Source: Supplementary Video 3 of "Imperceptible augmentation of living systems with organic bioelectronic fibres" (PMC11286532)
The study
The authors spin thin conducting polymer fibres (PEDOT:PSS with hyaluronic acid and polyethylene oxide, each about 1-5 µm wide) from solution directly onto living surfaces such as fingertips, plants and chick embryos, to make open, substrate-free electronic networks.

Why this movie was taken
It is part of the tests of fibre deposition on delicate living tissue. A wild-type day-3 chicken embryo was taken from the egg with its whole yolk and placed in a petri dish. Fibres were spun over it for about 5 min at room temperature, as a grid lying on top of the vitelline membrane that covers the yolk. The dish then went back to a 37 °C incubator for 15 min before filming. Single colour view, no fluorescent marker or stain described; the fine straight crossing lines are the fibre grid. Printed label: speed 1x (real time). Scale bar 2 mm. No clock is printed. The supplement says day 3, although the main text cites this video when discussing day-2 embryos.

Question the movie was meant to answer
What, if anything, changes or moves in the embryo and in the fibre network while the network lies over it?

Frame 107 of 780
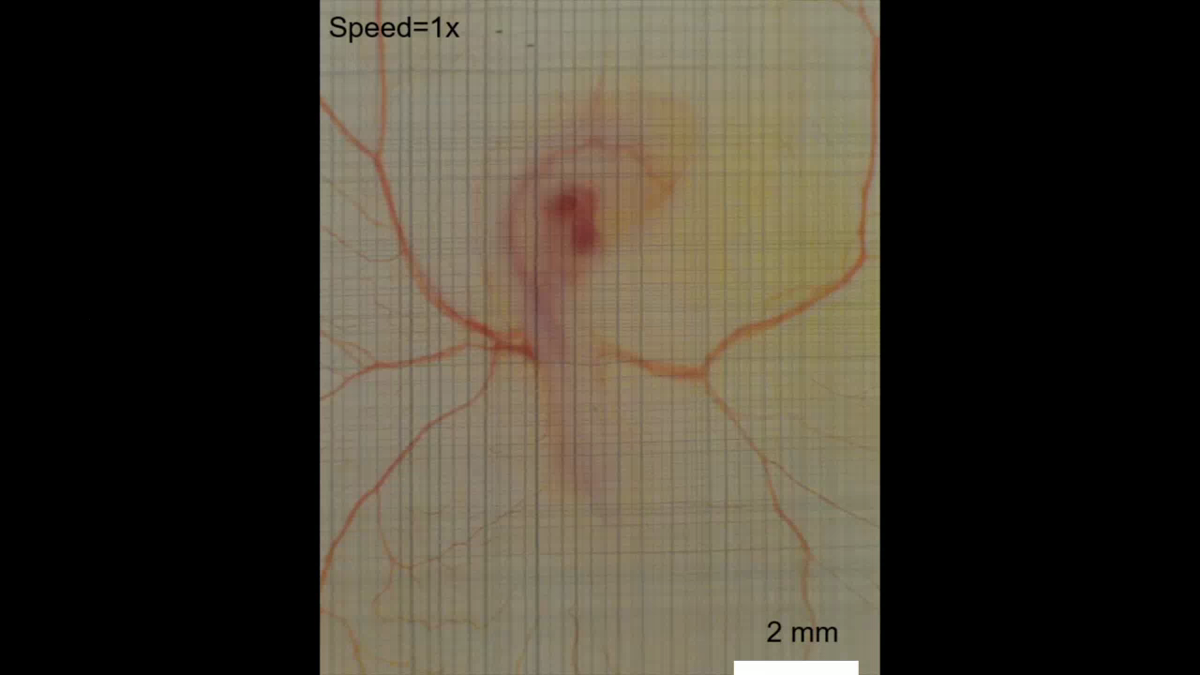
The embryo has a working circulation that extends well beyond its body: a looped heart feeds vessels that branch over the yolk. In chick embryos of this age, the heart muscle paces itself, since pacemaker cells at the inflow end fire without nerves and contraction sweeps through atrium, ventricle and outflow tract, usually about two times a second when warm. Blood leaves the trunk through paired vitelline arteries, picks up oxygen and nutrients in the yolk sac capillaries, and returns by veins.

Haemoglobin in the red cells supplies the contrast here. The heart is a dense, two-lobed pool of blood, probably atrium and ventricle, tucked into the curve of the flexed head and neck. Large vessels, probably the vitelline arteries, reach the mid-trunk from both sides, and their branches look filled and continuous, with no obvious pooled blood suggesting haemorrhage. The body is softer in outline than the fibres, which fits its lying deeper, beneath the acellular vitelline membrane that carries the grid.

The experiment asks whether this heart keeps pumping under the network, and whether its motion reaches the fibres. The embryo looks intact and perfused, but one frame cannot show beating or flow; cyclic changes in the heart's blood content would.

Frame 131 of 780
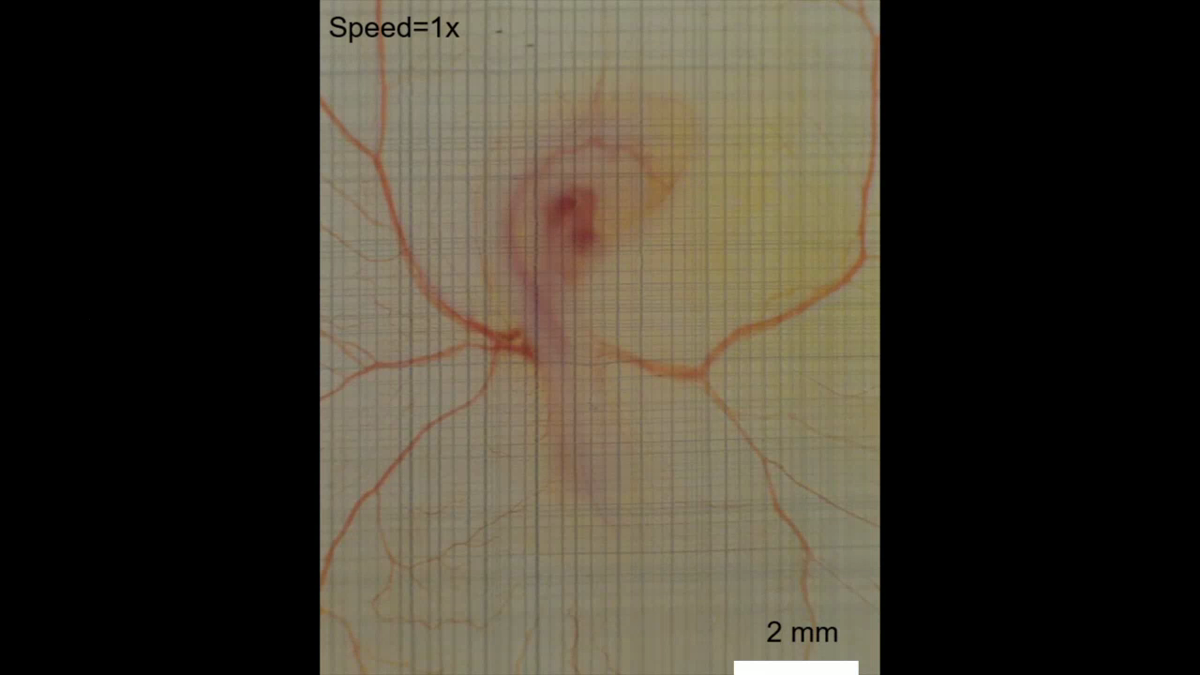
The heart starts to contract, the first direct sign here that it is pumping under the fibres. Both lobes stay dense until about frame 125. The upper lobe, probably atrium, then pales slightly, and by 131 the lower lobe, probably ventricle, has begun to narrow and pale, leaving the pool hook-shaped. That order is what a heart paced from its inflow end should show, with the atrium squeezing first and pushing blood into the ventricle.

A short looped vessel beside the trunk, where a vitelline vessel joins the embryo, darkens from about 127, as the upper lobe pales and a few frames before the ventricle loses any blood. It gains red cells too early for an ejected arterial pulse. Back-pressure into a vein as the atrium contracts fits better, though slight lifting of the vessel could look similar.

I cannot yet read a full cycle or a rate. The wider vessels keep their calibre, and the grid lines hold their spacing and alignment over the heart, so any heartbeat motion reaching the fibres is too small to see here, probably because the vitelline membrane and fluid lie between.

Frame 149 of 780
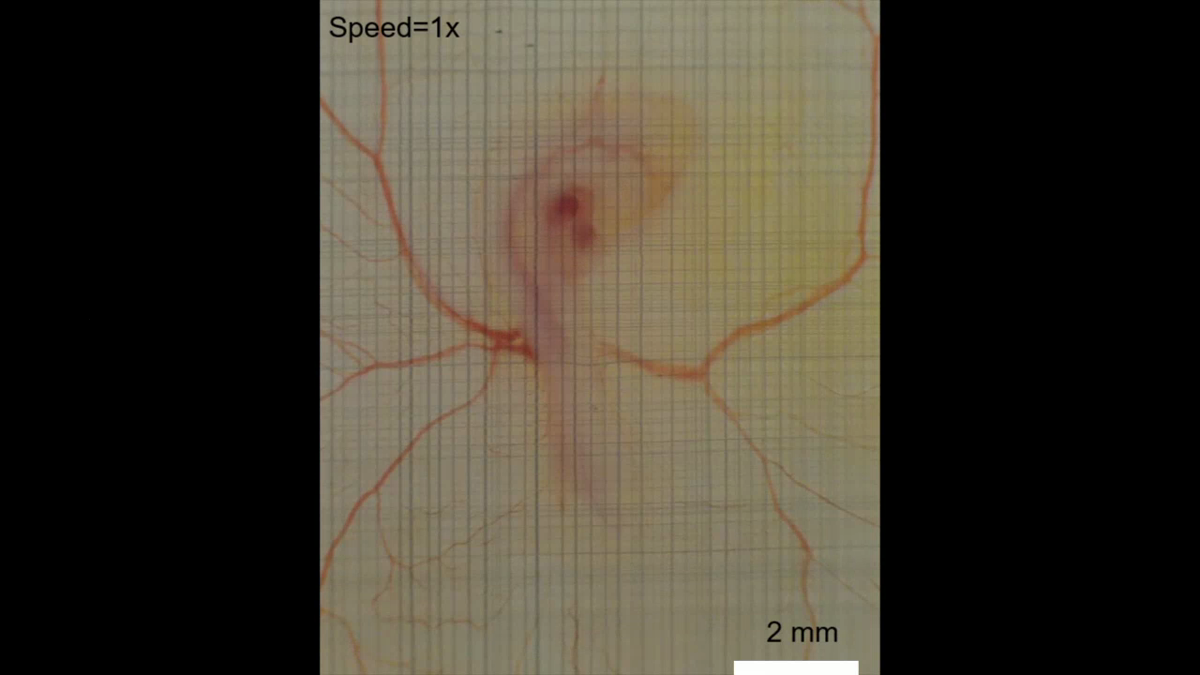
The heart now completes an emptying and refilling of its lower lobe, which makes rhythmic pumping under the fibres much more secure. That lobe, already paling at the start, is only a faint patch by about 141-145 and a distinct, blood-rich spot again by the end. Meanwhile the upper lobe regains blood, becoming a compact dark pool with a dense streak on its trunk side. If the lower lobe is ventricle and the upper atrium, this is ventricular ejection while the relaxed atrium refills, followed by the start of ventricular filling. The limb joining the lobes pales last, from about 143, as an outflow tract squeezing after the ventricle would do. The overlapping loop leaves these identities provisional. Because parts of the heart change in turn, a focus or lighting shift is unlikely.

The looped vessel beside the trunk keeps darkening until about 137 and stays dark while the ventricle is empty, so its extra blood is held through the whole ejection. The grid remains straight and in register over the heart, so any beat-driven movement of it is below what these frames resolve.

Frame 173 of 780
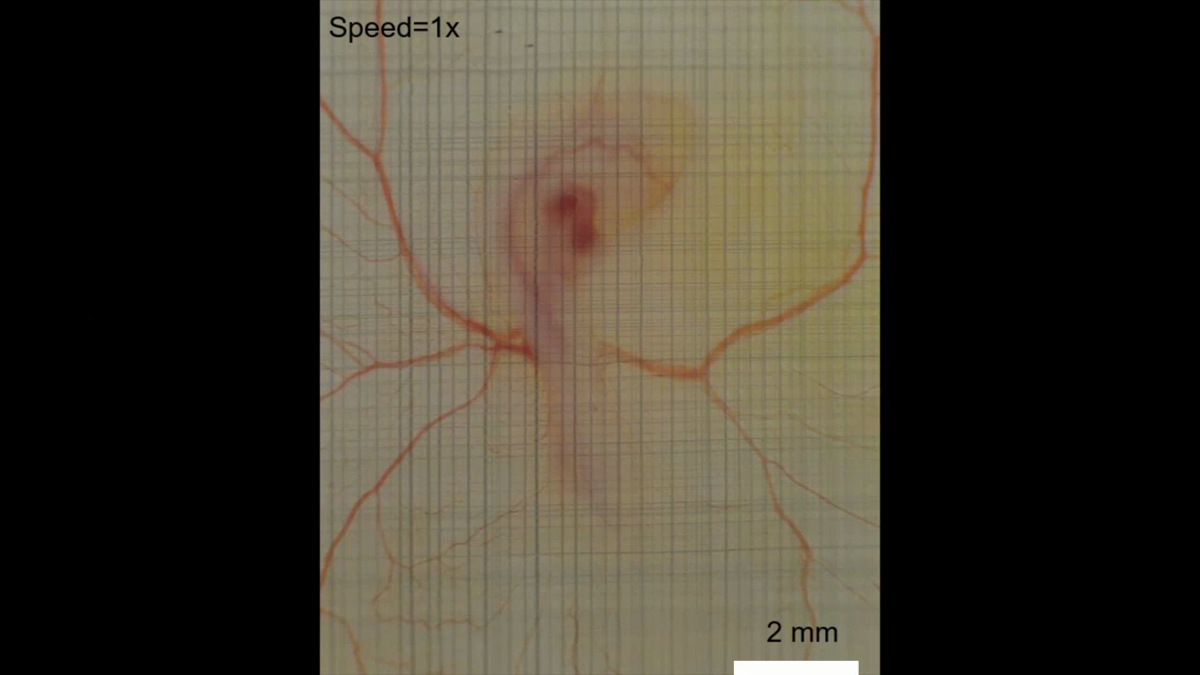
The heart is in its filling phase: the lower lobe, provisionally ventricle, takes in blood and then holds it without emptying again. It goes from a small, moderately dark spot to a broad, dense pool, mostly in the first half of the interval, and then changes little. The limb joining it to the upper lobe also fills, so the two become one continuous curved column, as expected of a looped tube whose relaxed wall lets blood in. The upper lobe's darkest core looks slightly less compact by the end, which could mean blood passing downstream, but it remains well filled.

The looped vessel beside the trunk gives up its extra blood over the same interval, fading steadily but more slowly than the ventricle fills. That fits blood held back in a vein and now draining into the relaxed heart.

The pause after filling suggests a fairly slow beat. If the film runs at 25-30 frames per second, more than a second has passed since the last emptying began, slower than is usual for a warm embryo; cooling outside the incubator is a possible cause. The other large vessels keep their calibre, and the grid stays undistorted as the chamber fills beneath it.

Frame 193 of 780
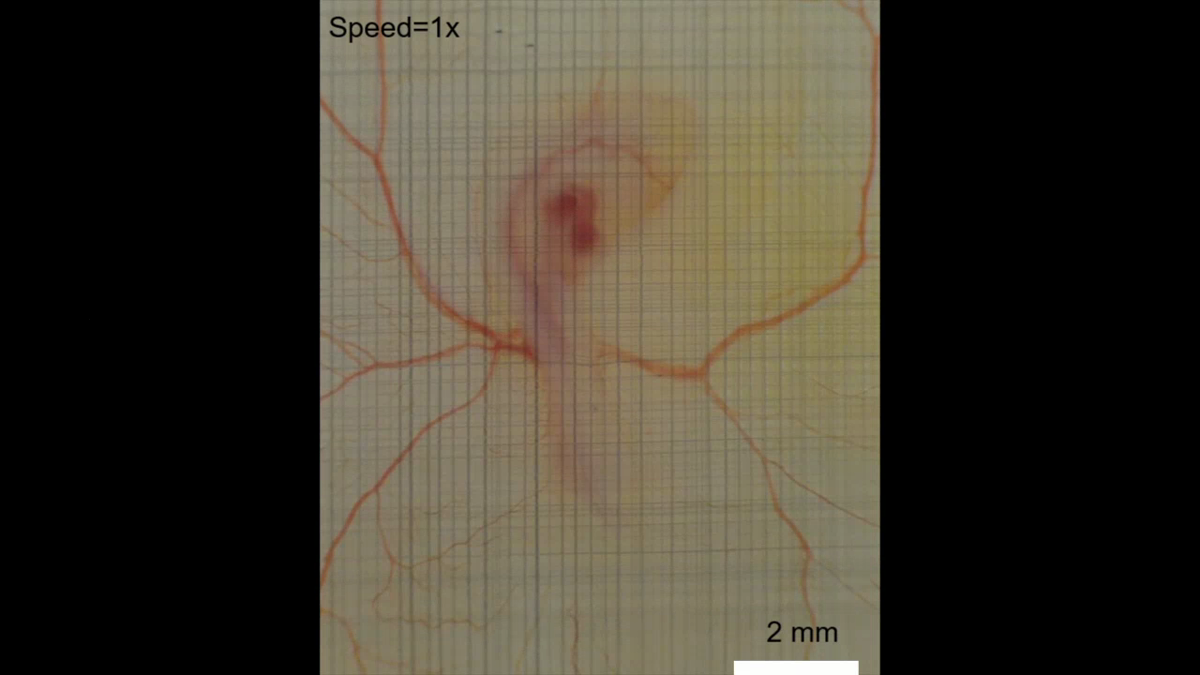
The heart stays in a long rest between beats. Both lobes and the limb joining them remain full of blood, with no paling or narrowing like the earlier ejection. That emptying and early refilling lasted about 18 frames, so a similar beat would be hard to miss here.

About 60 frames have now passed since the last emptying began, or 2 s or more if the film runs at 25-30 frames per second, which strengthens the case for a slow rhythm. The upper lobe, provisionally atrium, shows no clear contraction either. This fits infrequent pacemaker firing better than atrial beats failing to reach the ventricle, though a weak atrial beat could be hidden in the overlapping loop. Cooling is a plausible cause, since it slows embryonic pacemaker cells, but handling or the fibres cannot be excluded without an uncovered control.

The vitelline vessels stay filled, with no visible pulse, and the grid holds its position over the resting heart.

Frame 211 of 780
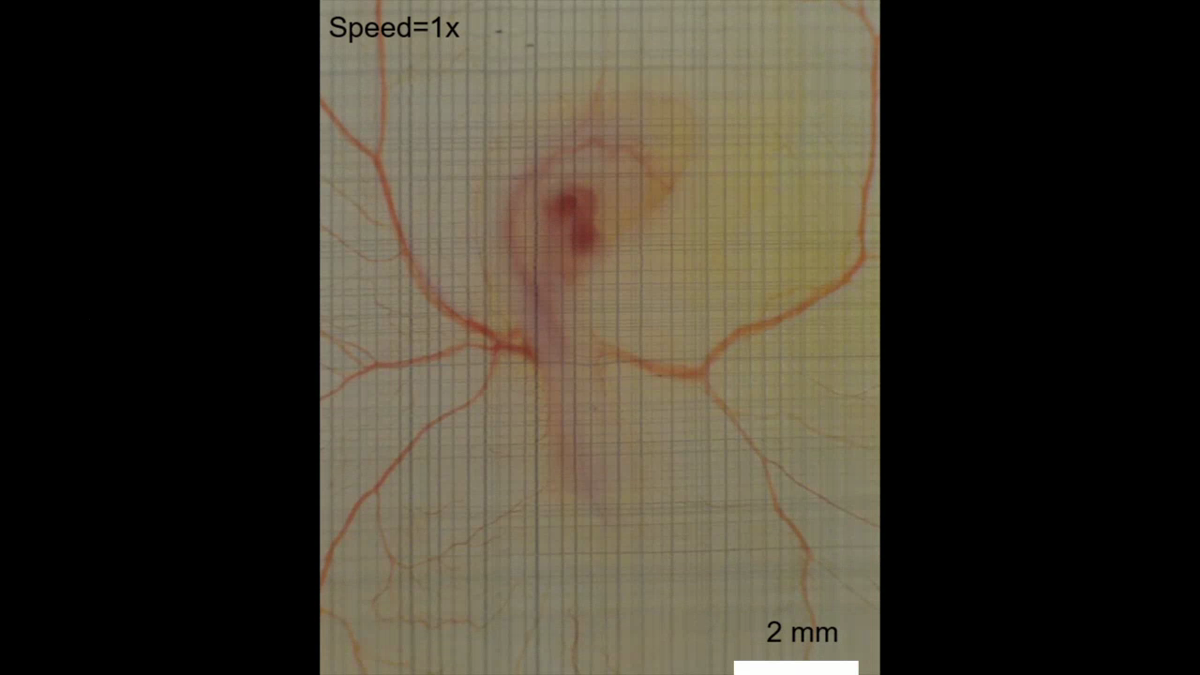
The heart stays at rest with its chambers full, and no new beat begins. Both lobes and the limb between them keep their dense blood content throughout, without the marked paling of the lower lobe seen during ejection. About 80 frames have now passed since that emptying began, roughly 3 s if the film runs at 25-30 frames per second. That interval alone would mean fewer than about 25 beats per minute, far below a warm embryo's usual rate, but one gap cannot separate a steadily slow rhythm from an irregular pause.

The blood held in the relaxed chambers suggests that the next beat awaits a pacemaker impulse rather than more filling. The vitelline vessels also keep their calibre and colour, but at this scale filled vessels do not prove that blood is flowing. The trunk shows no clear twitch or bend, and the grid stays in register over it, a useful still baseline for the next contraction.

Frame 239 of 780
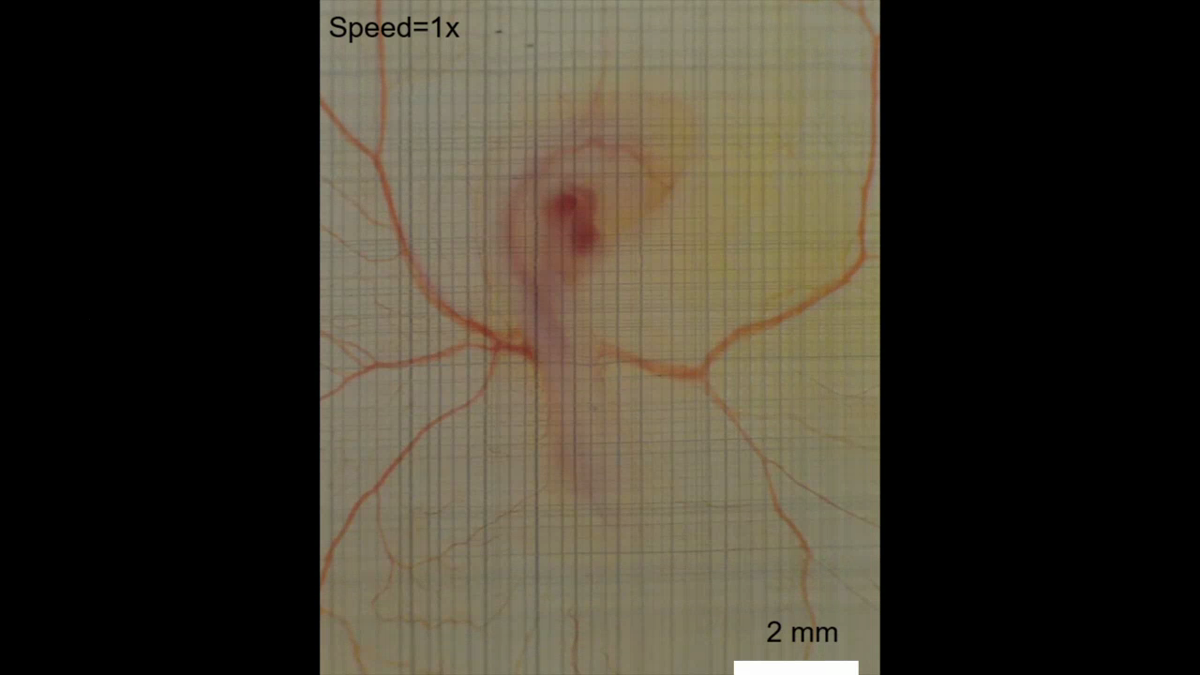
The heart is still in its long diastolic pause, and no new contraction begins. Both lobes and the joining limb stay filled, and the small changes in the darkness and edges of the pool are no larger than the differences between neighbouring frames. An ejection like the earlier one, which took about 18 frames, would have shown.

About 110 frames have passed since that emptying began, roughly 4 s at an assumed 25-30 frames per second. Even at 60 frames per second, the gap would be near 2 s, so the slow interval does not depend on the exact frame rate. The chambers were full early in this wait and have gained little since, so slow filling is an unlikely reason for the delay; infrequent pacemaker firing, probably from cooling, remains the simpler guess.

The vitelline vessels stay filled without a visible pulse, and the grid keeps its alignment over the quiet heart.

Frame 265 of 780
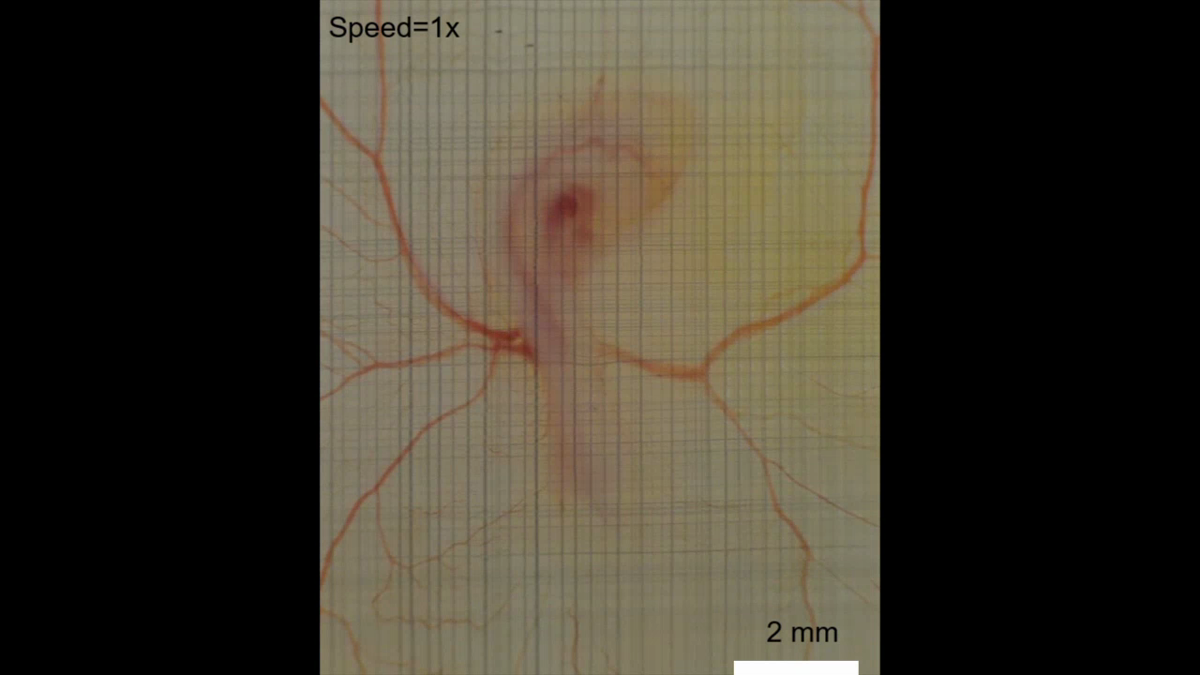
The long pause ends as the heart begins a second beat, in the same order as the first. The upper lobe, provisionally atrium, pales slightly from about 251-253 while the lower lobe, provisionally ventricle, is still full. The lower lobe then starts to empty near 255 and is only a faint patch by 265, when the upper lobe has regained a compact dark core. An atrial contraction therefore seems to precede the ventricular one, and the rhythm has resumed under the fibres. The two emptyings begin about 125 frames apart, some 4-5 s at an assumed 25-30 frames per second, or about 12-15 beats per minute. One interval cannot show whether the rhythm is regular.

The looped vessel beside the trunk darkens with the upper lobe's paling, a few frames before the ventricle loses blood, so venous back-pressure from the atrium again fits better than an arterial pulse. A small vessel over the head becomes clearer slightly later, as the ventricle empties. Slight lifting of the embryo could contribute to both. The grid stays in register.

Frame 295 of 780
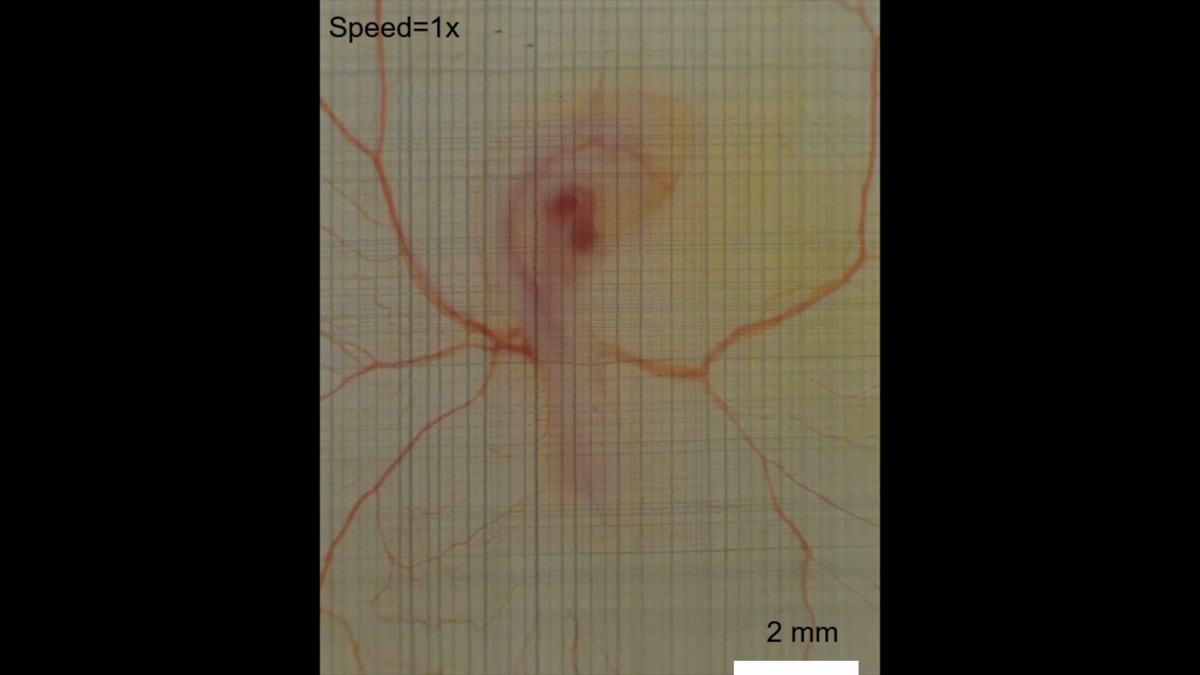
The heart finishes its second ejection and refills, moving from systole back to diastole. The lower lobe, provisionally ventricle, is still a faint patch for about the first five frames, becomes a distinct blood-rich spot by about ten, and is dense by about fifteen, then barely changes. The limb joining the lobes pales briefly as the lower one refills, most around 275-280, then fills again, as expected if it is outflow tract contracting after the ventricle. The upper lobe's compact core loosens and lightens slightly, consistent with blood passing downstream. The same quick refill and plateau followed the first beat, so each contraction looks complete and relaxation brisk even though beats are rare. That points to slow pacemaker firing, probably from cooling, more than to weak muscle.

The looped vessel beside the trunk stays dark while the lower lobe starts refilling, then thins and pales; the small vessel over the head also fades. Their return towards baseline strengthens a link to the beat. Blood held back in veins and then draining into the relaxed heart would fit the loop, though slight lifting and settling of the embryo is not excluded. The grid stays straight and in place.

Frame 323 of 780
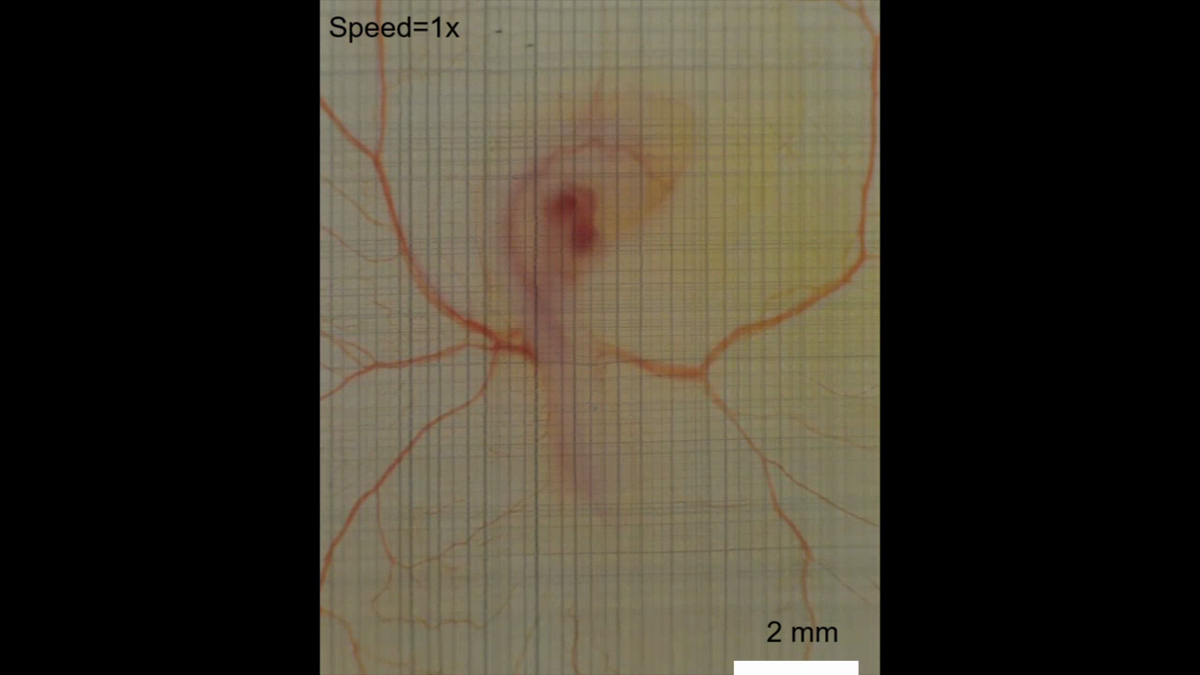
The heart is back in its long diastolic rest, with no third contraction yet. Both lobes and the joining limb stay filled, and the lower lobe, provisionally ventricle, neither pales nor visibly gains more blood. About 65-70 frames have passed since the second emptying began, only around half the previous beat-to-beat interval, so this quiet is expected if the rhythm is slow and regular. In that case the next emptying should start near frame 380-390; a clearly earlier or later one would point to irregular pacemaker firing.

The root of the vessel beside the trunk and the small vessel over the head hold their resting appearance while the heart is still. That fits their earlier darkening being tied to the beat, but does not separate a pressure pulse from movement of the embryo. The grid also stays in register over the quiet heart.

